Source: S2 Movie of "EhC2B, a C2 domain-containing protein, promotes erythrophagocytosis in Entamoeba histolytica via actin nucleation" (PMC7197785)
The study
The authors study EhC2B, a protein with a C2 domain (a type of domain known to bind lipids, often with calcium). They test what it binds in vitro, and film where it sits in living amoebae (trophozoites) and what it does when they meet other cells.

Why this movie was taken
It belongs to the localisation experiments, here with CHO cells (a mammalian cell line) offered as cargo instead of red blood cells. The amoebae, strain HM1:IMSS, stably overexpress EhC2B tagged with GFP (green). The paper describes no dye on the CHO cells. The grey image appears to be transmitted light (the figure legend mentions DIC). Live confocal imaging, 60x oil objective, single panel. 108 frames; the printed clock runs from 00:00 to 01:47, probably min:s, so about 1 s per frame, but its units are not printed. No scale bar is visible in the frames seen.

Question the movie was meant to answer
Where is GFP-EhC2B in living amoebae in the presence of CHO cells, and how do the amoebae interact with those cells?

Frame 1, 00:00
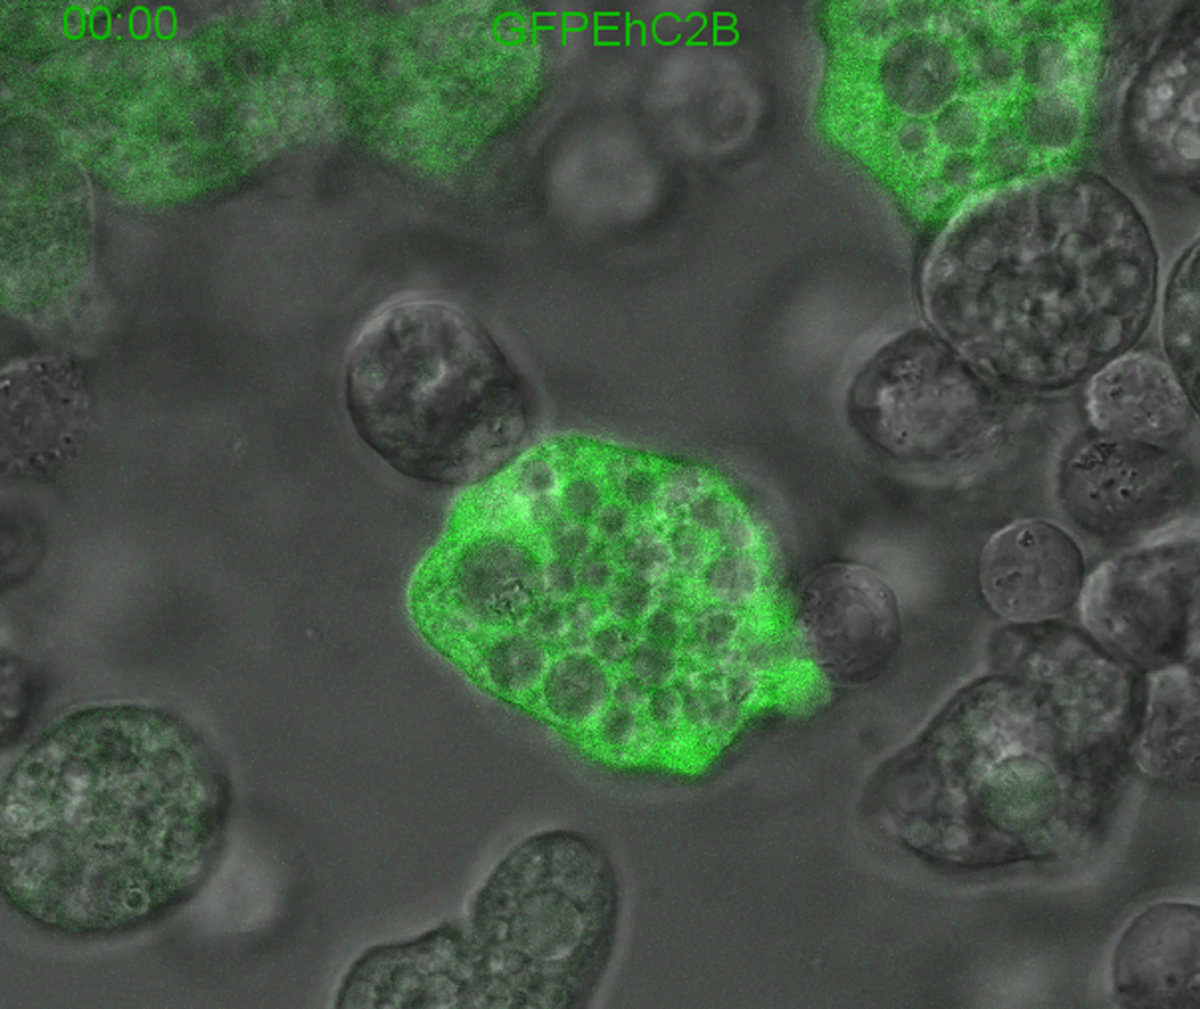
Entamoeba histolytica feeds on host cells by gripping them, largely through its Gal/GalNAc lectin, then pushing actin-driven membrane around them. In other work it swallows dead cells whole (phagocytosis) and nibbles pieces from live ones (trogocytosis). Calcium signalling helps start this: a related protein, EhC2PK, uses its C2 domain to bind phosphatidylserine on the inner membrane leaflet and recruits actin-regulating partners to the nascent cup. The experiment asks whether EhC2B likewise gathers where the amoeba meets CHO cells.

The central trophozoite is already touching two cells without GFP, the smaller one probably a CHO cell. Beside that cell it has extended a short, blunt protrusion rich in GFP-EhC2B and largely clear of vacuoles, which could be an early cup arm or just a pseudopod. GFP-EhC2B fills the cytoplasm, is brighter along parts of the cell margin, and is excluded from the many vacuoles, which show no consistent bright rims. Because the vacuoles displace cytosol, a vacuole-free edge would look bright even without membrane recruitment. The dim, granular large cells are probably low-expressing trophozoites, so expression varies widely. A single frame cannot show whether the contact will become ingestion.

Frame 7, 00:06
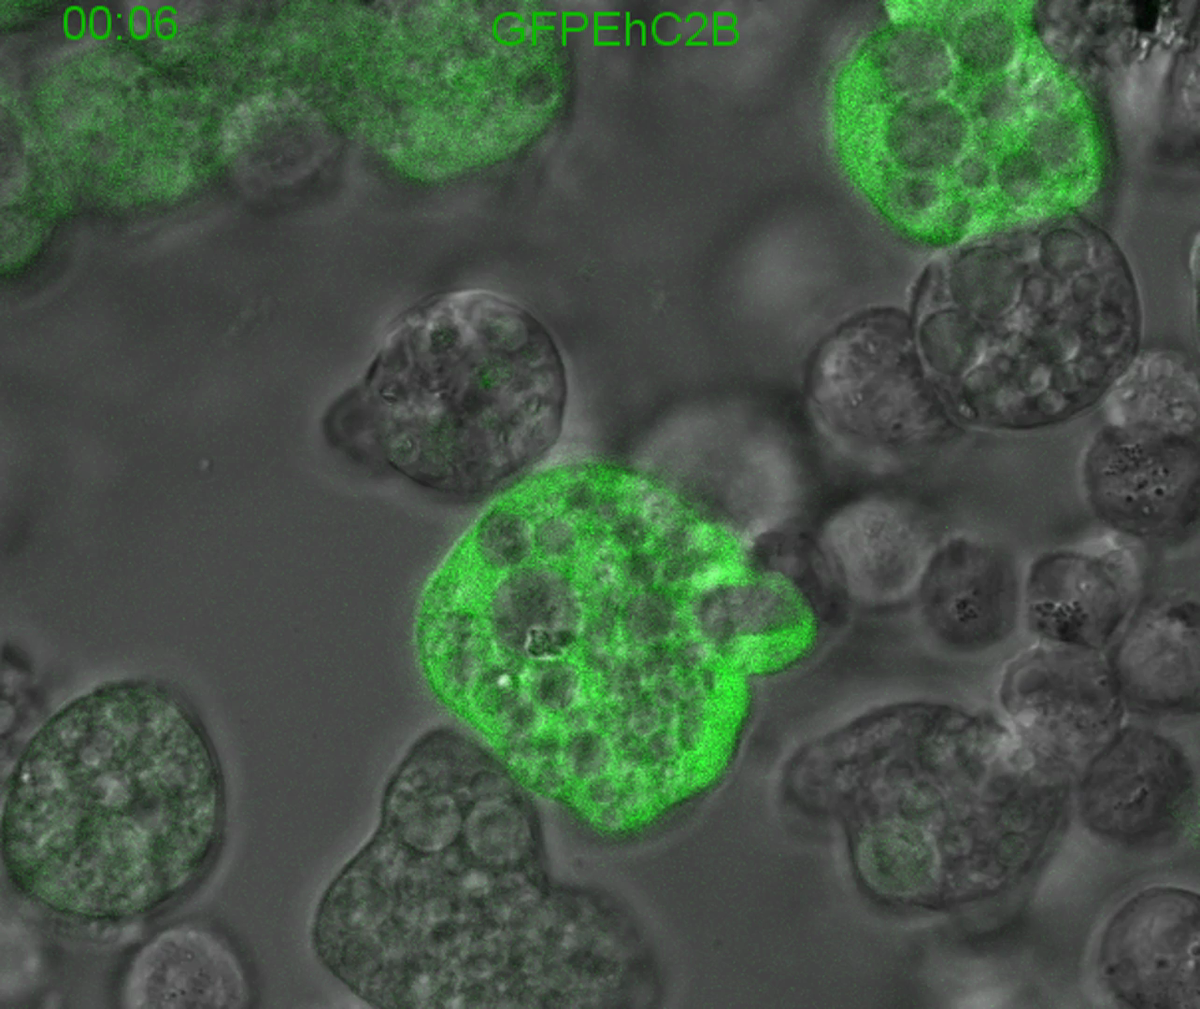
The trophozoite is taking in material from the small neighbouring cell, probably CHO, so the blunt protrusion noted earlier was an early cup arm. A second arm appears by 00:01, and by 00:02 the pair flanks a GFP-free strip continuous with the target. The longer arm then bends around the strip, which is largely surrounded by 00:06, while a dark part of the target remains outside. This narrow, stretched uptake suggests trogocytosis, but whole-cell ingestion through a tight cup remains possible, as neither severing nor closure is visible.

Actin polymerisation probably drives arms this fast, seconds if the clock is min:s. GFP-EhC2B is bright throughout both arms, but less clearly so at the cup base. That fits recruitment to advancing membrane, though vacuole-free cytosol could add to it.

The other, larger neighbour draws no cup despite contact; its clear bulge and vacuoles suggest a low-expressing amoeba, so touch alone does not trigger engulfment here.

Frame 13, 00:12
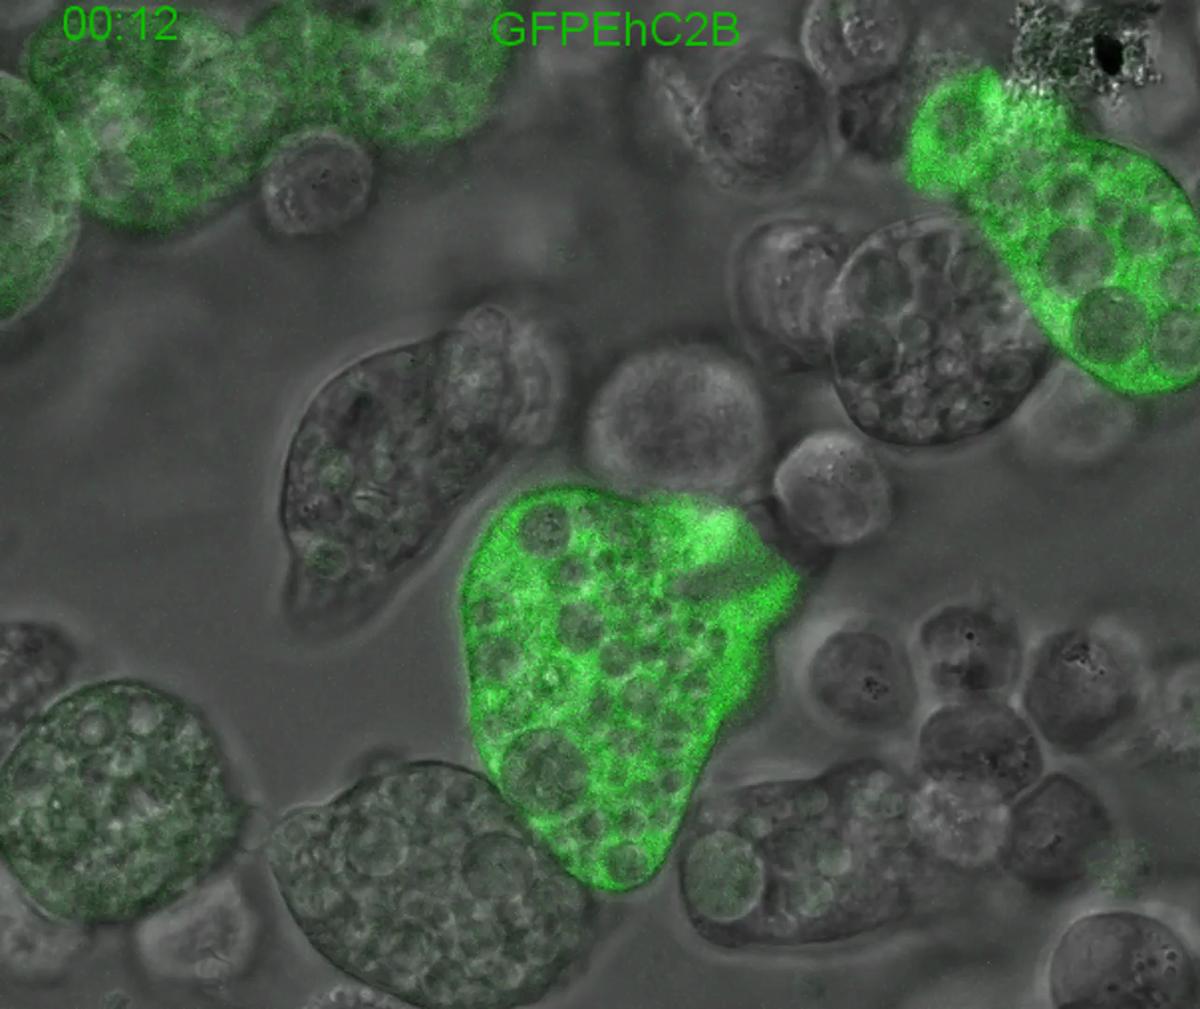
The central trophozoite keeps hold of its target but does not complete ingestion. The GFP-free strip still runs from the dark target remnant into the cup, so the near-enclosure at 00:06 was not closure. From 00:09 the curled arm straightens into a wedge against the target while the other arm becomes more prominent, leaving the strip narrower and squeezed between them. The amoeba may be pulling or pinching its prey, which still fits trogocytosis, though nothing has visibly been severed. GFP-EhC2B stays strong in both arms. The very bright patch beside the strip at 00:12 could be local recruitment, but the pale transmitted-light background there may exaggerate it.

A second strongly expressing amoeba offers a useful comparison: it pushes out a blunt front and glides past a vacuolated, probably low-expressing amoeba, vacuoles flowing forward, without forming a cup. Its vacuole-poor front at 00:08 is no brighter than its body, modestly favouring cup enrichment over simple vacuole exclusion, although focus could differ.

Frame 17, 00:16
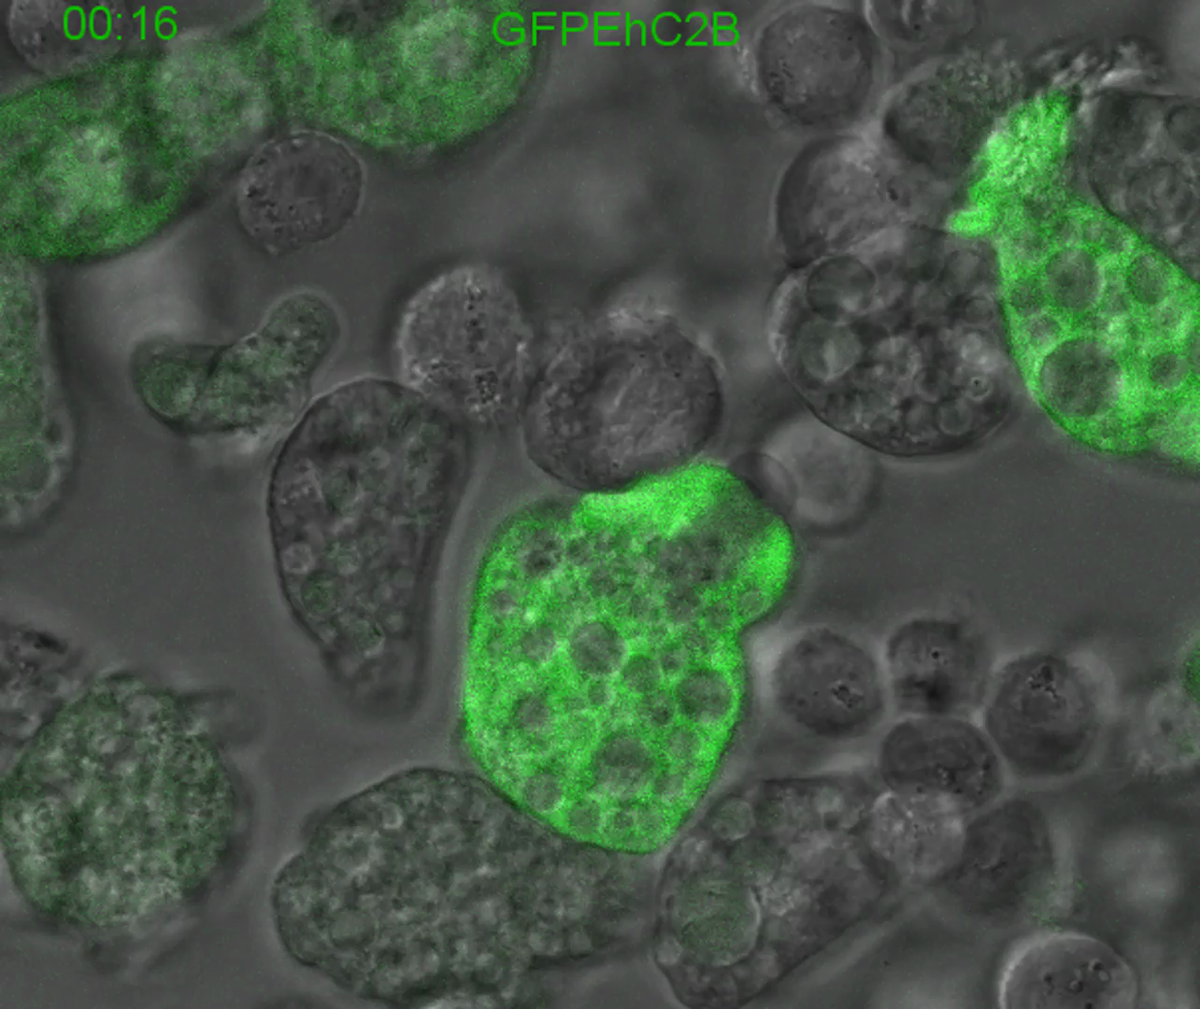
The central trophozoite now broadens its grip instead of finishing the pinch. One cup arm spreads as a vacuole-free, GFP-EhC2B-rich cap along the underside of the round, GFP-free cell beside it, probably another CHO cell, while the other arm rounds into a lobe. The GFP-poor zone between them reaches the margin only as a grey, blurred band next to the first target, so closure or severing remains unproven. Its inner end has widened into a granular, GFP-poor area at the cup base, which could be prey drawn in from another depth or an internal body coming into view. The tapered opposite end also rounds up, suggesting cytoplasm is shifting toward the contact. The cap stays bright against the darker neighbour, so pale background alone does not explain it, though vacuole exclusion may contribute.

The second bright amoeba weakens the idea that enrichment is cup-specific. Its body moves away from the clump of debris while the end near the clump narrows, loses its lobe and becomes wrinkled and bright. That resembles a uroid, the contractile rear where Entamoeba folds up membrane, so GFP-EhC2B may also mark folded membrane or dense, vacuole-free cytoplasm.

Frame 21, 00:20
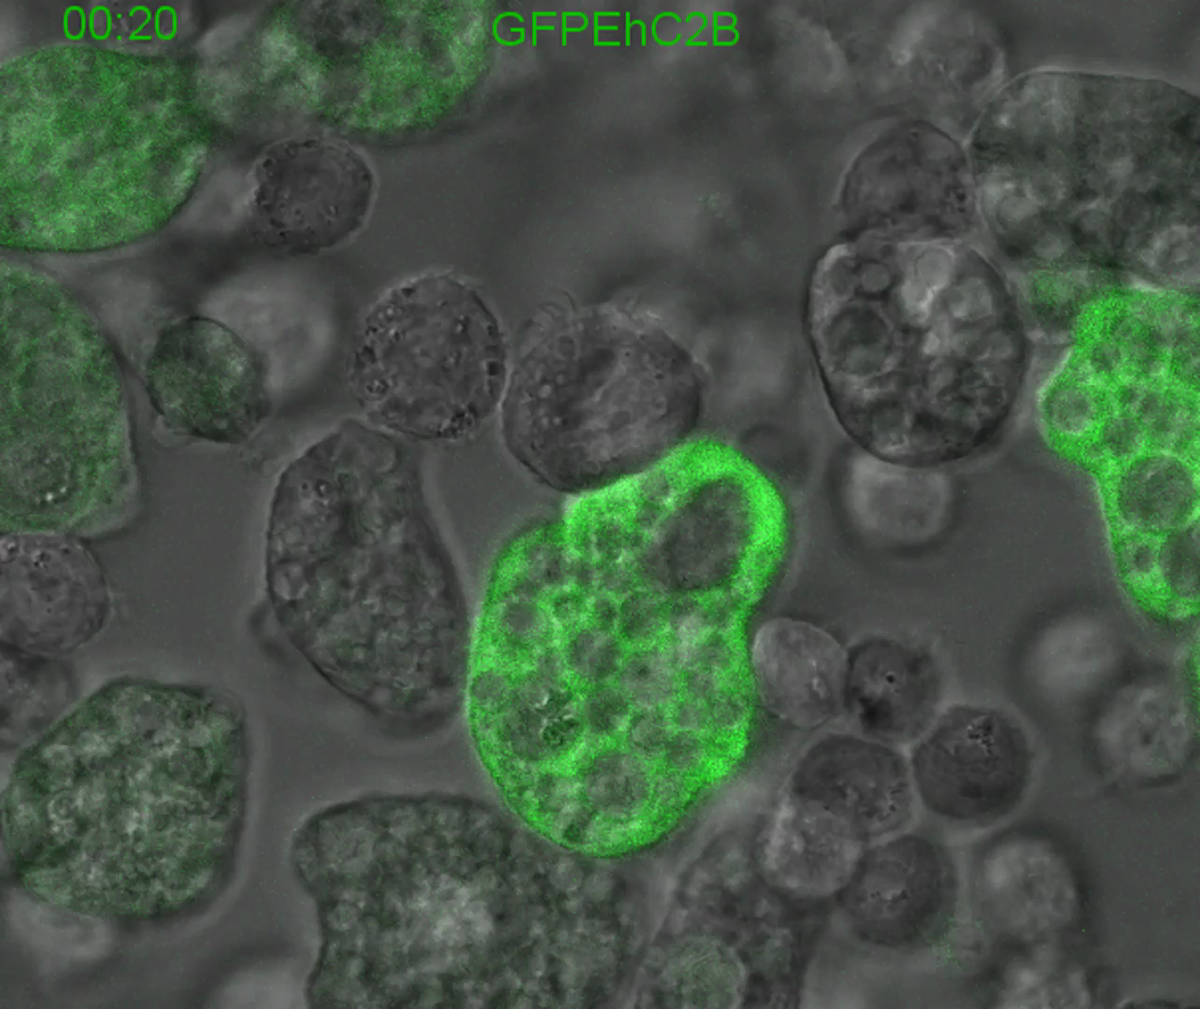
The central trophozoite has apparently closed its cup. The two arms meet between 00:18 and 00:20, the GFP-free strip no longer reaches the margin, and an oval, granular body ringed by cytoplasm lies beneath the join. The cap and lobe I read as a broadened grip were therefore closing arms, not a turn to a second target. The oval body covers more than twice the area the strip had at 00:06, although the strip had been narrowing since then. It is therefore not simply that strip pinched off in this plane: more prey may have been drawn in at another depth, or an internal body such as the nucleus may have slid beneath the arms. A faint target remnant still lies just outside, favouring trogocytosis, though a thin connection out of focus could persist.

GFP-EhC2B in the outer wall is about 1.2 times the brightest cytoplasm elsewhere, and less distinct on the inner side. The cap beside the round neighbour fills with small vacuoles and loses its uniform brightness, so part of its earlier signal was probably vacuole-free cytoplasm.

The second amoeba's uroid-like tail shortens into knobs by 00:19, then dims, probably through retraction or leaving focus.

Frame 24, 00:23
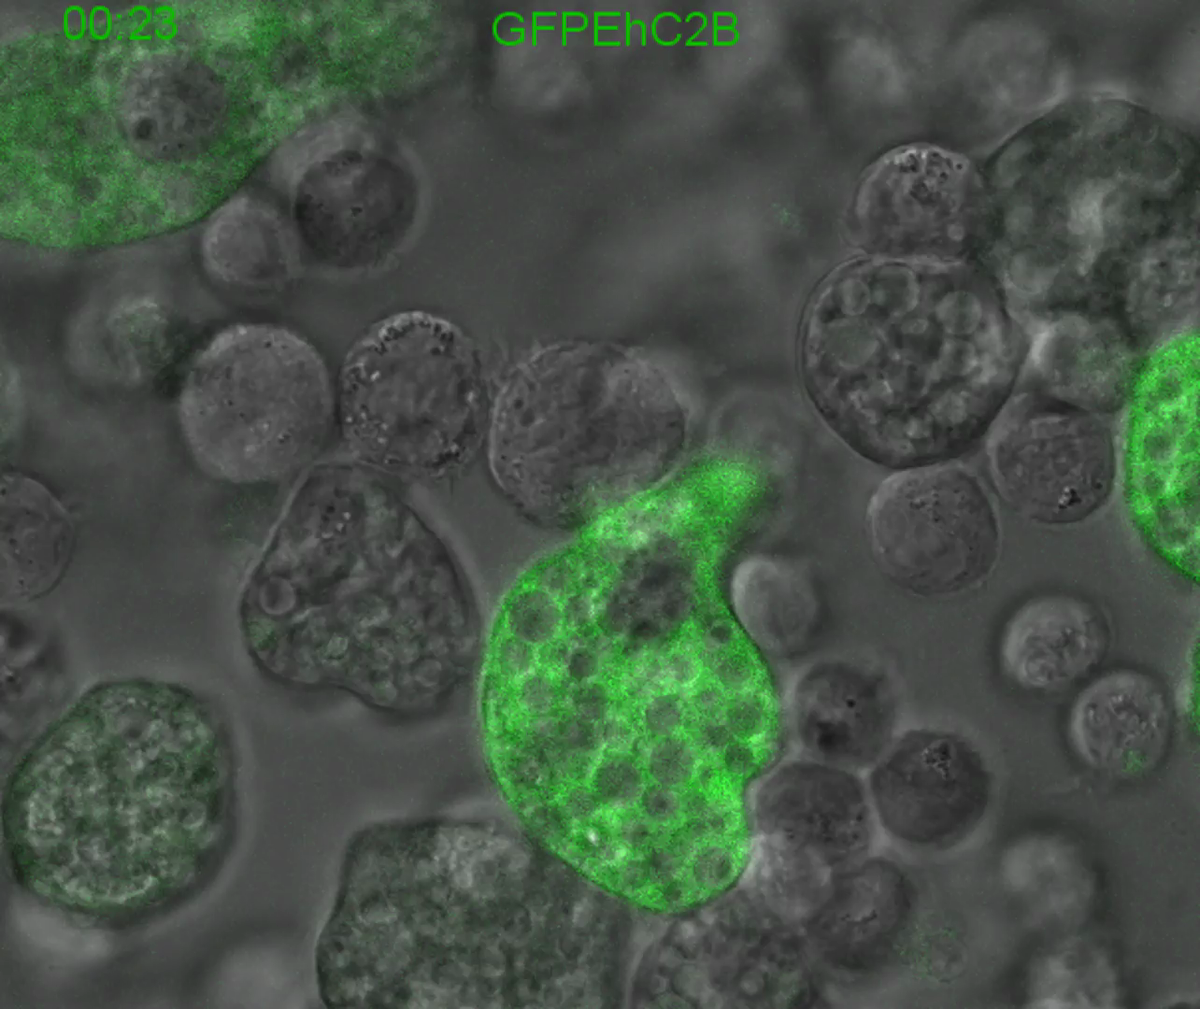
The central trophozoite carries the oval body inward. Cytoplasm thickens between that body and the old cup tip, and no channel to the margin reopens, which fits the closure read at 00:20 but would also be seen if the body were an organelle that had moved under the cup. Its contents remain granular and barely shrink, so there is no sign of digestion. The former cup tip draws out into a blunt, blurred protrusion beside the faint target remnant, perhaps a new pseudopod or membrane still tethered to prey.

GFP-EhC2B in the old cup wall falls by about a quarter between 00:21 and 00:22, to no more than the brightest cytoplasm elsewhere, leaving no bright ring around the oval body. That fits transient association with the cup and release after sealing, but the cup edge blurs in the same second, so a focus change could account for the step.

The opposite flank pushes a lobe toward the CHO-like cluster at 00:21, then presses against it, with a small bright patch at the contact by 00:23 but no cup. A moderately expressing amoeba nearby now shows a round, GFP-poor body with dark granules, close to CHO size, either swallowed whole or merely overlapping.

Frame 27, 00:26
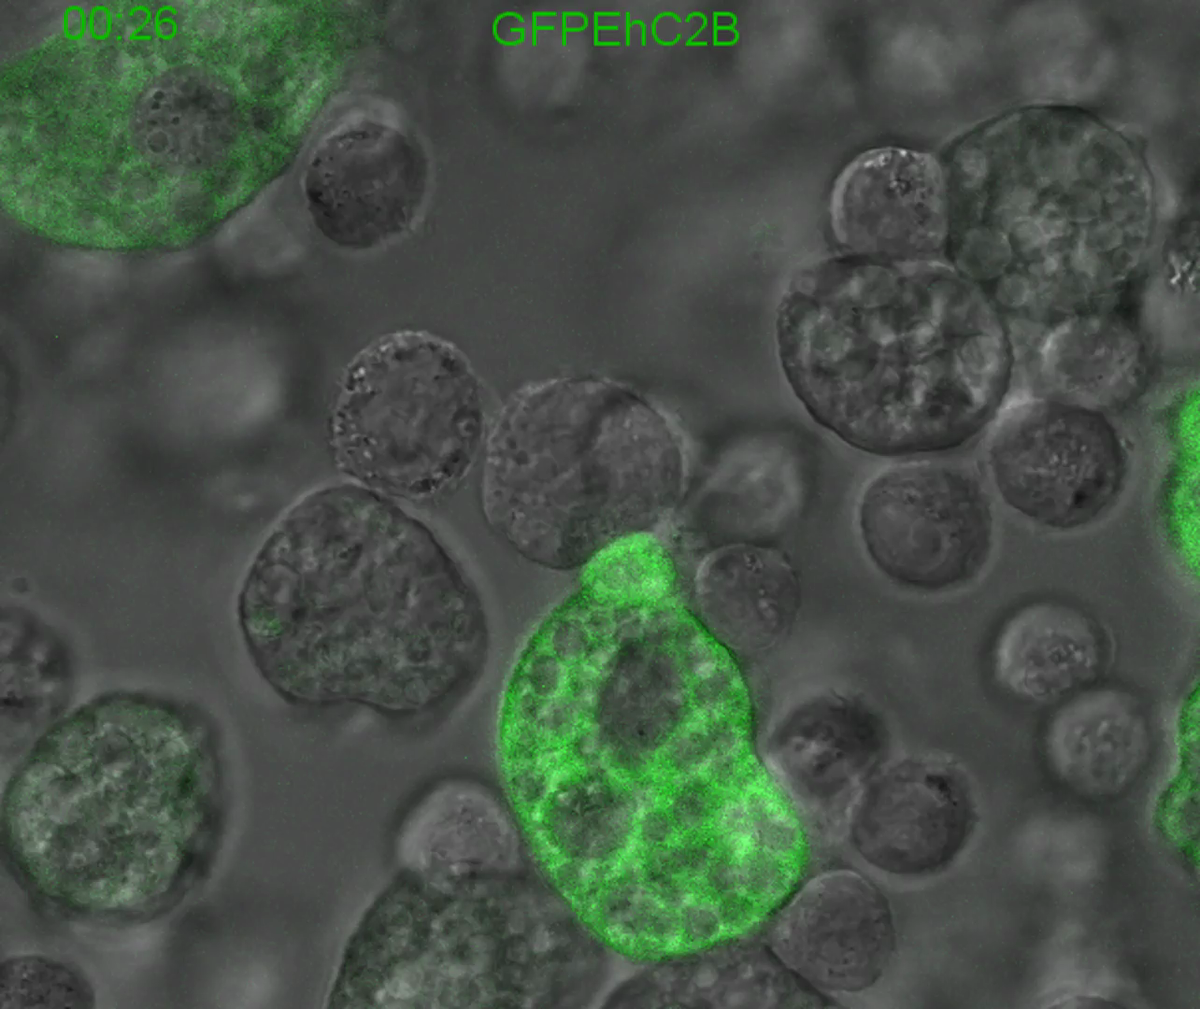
The central trophozoite pulls away from its feeding site, carrying the oval body deeper into the cell. The protrusion beside the target blurs at 00:24 and is gone by 00:25, while the opposite end advances, so the old cup region now trails as a constricted knob. The earlier "new pseudopod" reading therefore looks unlikely: retraction or a uroid-like rear fits better. A faint wisp at its tip could be prey residue. The oval body stays granular, with no obvious shrinkage.

GFP-EhC2B briefly forms a bright ring around a small GFP-poor centre at the retracting end at 00:24, fading into the bright, vacuole-poor knob by 00:26. It could be a small cup cut across, or folded membrane; no separate cargo is traceable.

The large body with dark granules sharpening in the lower cytoplasm is probably the vacuole whose similar refractile granules were already tumbling there at 00:05–00:11, before the cup closed. It would then hold an earlier meal or other loose contents, not this bite. The advancing flank displaces the CHO-like cluster without forming a cup.

